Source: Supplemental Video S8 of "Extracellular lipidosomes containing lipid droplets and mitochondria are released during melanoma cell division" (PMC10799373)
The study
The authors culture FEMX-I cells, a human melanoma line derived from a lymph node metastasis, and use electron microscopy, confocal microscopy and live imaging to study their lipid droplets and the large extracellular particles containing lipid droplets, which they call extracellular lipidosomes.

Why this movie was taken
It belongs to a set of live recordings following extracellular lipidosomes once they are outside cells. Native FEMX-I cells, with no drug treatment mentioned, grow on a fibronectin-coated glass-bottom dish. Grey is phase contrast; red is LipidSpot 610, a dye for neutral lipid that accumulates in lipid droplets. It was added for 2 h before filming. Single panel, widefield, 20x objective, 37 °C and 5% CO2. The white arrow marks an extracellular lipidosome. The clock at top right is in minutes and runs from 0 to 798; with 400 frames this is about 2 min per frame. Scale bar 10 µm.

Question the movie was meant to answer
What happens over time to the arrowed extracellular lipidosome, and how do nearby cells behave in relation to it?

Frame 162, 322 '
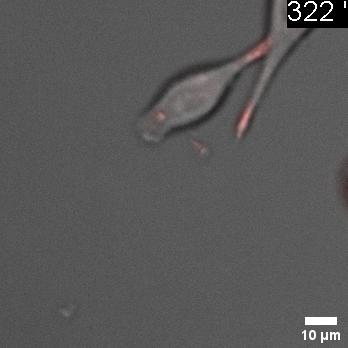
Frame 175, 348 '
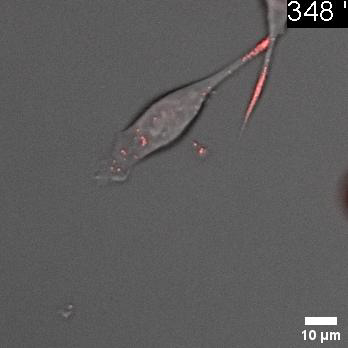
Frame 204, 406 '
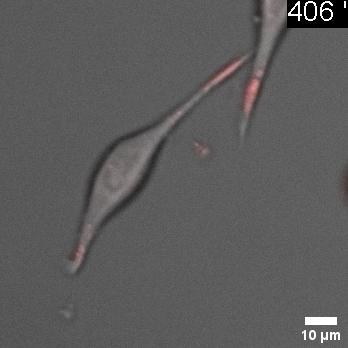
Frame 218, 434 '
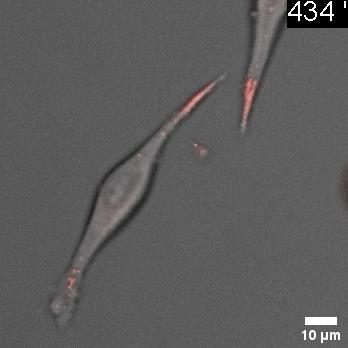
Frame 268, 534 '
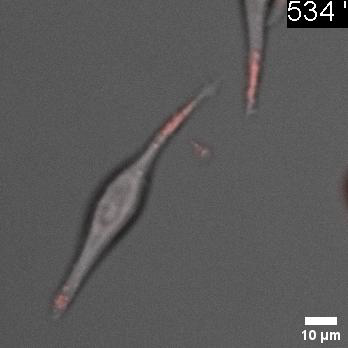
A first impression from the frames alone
The same cell ignores the lipidosome at about 4 µm, then later sends a directed side branch to it. Seen: the sister's flank passes at roughly 4-6 µm between 322' and 348' without contact, and its thin process lies near the particle for hours. At 680-684' it sends a lateral branch straight onto the particle. Inference: recognition may depend on cell state or cell region, or the particle's surface may have aged, for example by lipid exposure or opsonin adsorption. The contact follows soon after the cell reverses polarity and its tapered end thickens, so renewed actin activity there may be the permissive step. Chance remains possible with one event.

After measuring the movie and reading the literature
Melanoma cell bypasses lipid particle, later engulfs it
In one movie, one melanoma cell's side sat about 4–5 µm from a shed lipid-filled particle for roughly half an hour without visible contact, and over five hours later the tail-like end of the same cell put a short side arm onto the particle and took it in within minutes; one such event cannot show that the cell or the particle had changed.

What could not be tested comes first. Whether cell state, cell region, particle age or attraction caused the late uptake needs many cells, bead and empty-position controls, and surface and actin labels. None exists here; the event is one cell and one particle.

What is seen. The arrowed particle stays put until it is taken at 684 min. The sister cell's smooth flank comes to 4.3-5.1 µm from it and remains within 5.5 µm for about 28 min, at 334-360', with no visible contact. Its tapered process then lies mostly 6-9 µm away for hours. From about 638' the process draws in to 4.3-4.9 µm. At 678' the gap is empty; at 680' a thin straight arm joins the process to the particle's tail; at 682' it is a sheet; at 684' the particle has been pulled from its place; from 686' a dark, partly red vacuole sits in the process and moves towards the body. The observation is confirmed, with the closest flank approach slightly later than stated.

What it means. A particle is removed at its first productive contact, so every earlier approach is necessarily a miss, and the order alone is not evidence of a change. The mother and the other daughter also came to about 3.6-4.7 µm without visible touch. An exploratory arm meeting the particle when the process drew close is the simplest reading, at about even odds. Evidence against it: the arm looked aimed, with no comparable side branch seen by eye elsewhere on the process; faint whiskers from the other daughter may have touched earlier; and my bridge score is not specific enough to settle that.

The proposed permissive step gets mixed support. The body reverses before contact and the process thickens from about 650', but it is thinner again when the arm forms, and an earlier reversal with thickening gave no arm, at a wider gap. Reversal also shortens the distance, so the two are confounded.

Other movies. In S9 a tip comes next to a lipidosome, draws back, and takes it about 14 min later. In S6 a cell lay beside a much larger particle for about 50 min and left it. Closeness is therefore not sufficient.

In print. Fig. 5A shows this capture, and the text calls uptake 'somehow directed'. The figure's clock starts late and leaves out the earlier pass. Arm, contact, pull-in and wrapping is a known phagocytic sequence, and melanoma cells are known non-professional phagocytes. What remains is one unreported earlier miss, useful mainly as a caution about the claim of attraction.

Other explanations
1. Regional competence: processes and tips probe and engulf, body flanks do not (about 25%). For: 2 of 2 uptakes (S8, S9) are at lipid-droplet-rich processes or tips; the flank was smooth at an equal gap. Against: extremities of the mother and daughter B came as close and did not take the particle.
2. Cell-state change, repolarisation with new actin activity (about 10%). For: the body reverses before contact and the process thickens from about frame 319-325. Against: width peak had passed by contact; an earlier reversal with thickening (frames 241-270) gave no arm, though at a wider gap; reversal also shortens the distance, so it is confounded.
3. Attraction by a particle-derived signal, the authors' suggestion (about 9%). For: straight arm onto the target. Against: hours at 6-9 µm with no directed branch; no bead or empty-position control.
4. Particle ageing, e.g. phosphatidylserine or adsorbed opsonin (about 5%). For: more than 11 h in medium. Against: no progressive change in red signal or position beyond focus. True ages unknown; no surface stain.
5. Artefact or passing over the particle (<1%): bridge, sheet, removal and moving vacuole follow in order.

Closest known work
Nearest opened: PMC6032007 (opened by keyword): IpLITR 1.1b-expressing RBL-2H3 cells extend filopodia or thick actin-rich arms to beads, retract within seconds to minutes to tether them, then wrap them. Same: arm, contact, pull-in, wrapping. Differs: receptor-transfected cells, beads, no earlier pass by the same cell in the passages read.
PMC10799373 (source; opened by keyword): reports this same uptake and calls it directed; does not mention the earlier non-contact pass in the passages read.
PMC10453162 (opened by keyword): twelve melanoma cultures/lines all engulf dead homotypic cells. Differs: fixed end point, whole dead cells, no approach dynamics.
PMC5938291 (search opening only): islet macrophages constantly probe and capture granules and particles.
PMC10820749 (search opening only): Müller glia contact and cup dying cells, then often hand them to microglia.
Left as new: only the single timed sequence of non-contact flank pass, then uptake at a process of the same cell.

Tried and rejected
First particle measurement used a misplaced box and returned nothing; redone. Bridge score: finds 341-343 but frames 33-34 score as high as 341, and no background null was computed; it cannot exclude earlier thin contacts, so contact was judged by eye. Automatic side-branch counter: does not separate the true branch by length and misses the sheet, so no chance probability is claimed. First version of that script crashed. One search for a cell bypassing then taking the same particle found no match; this is a weak negative.

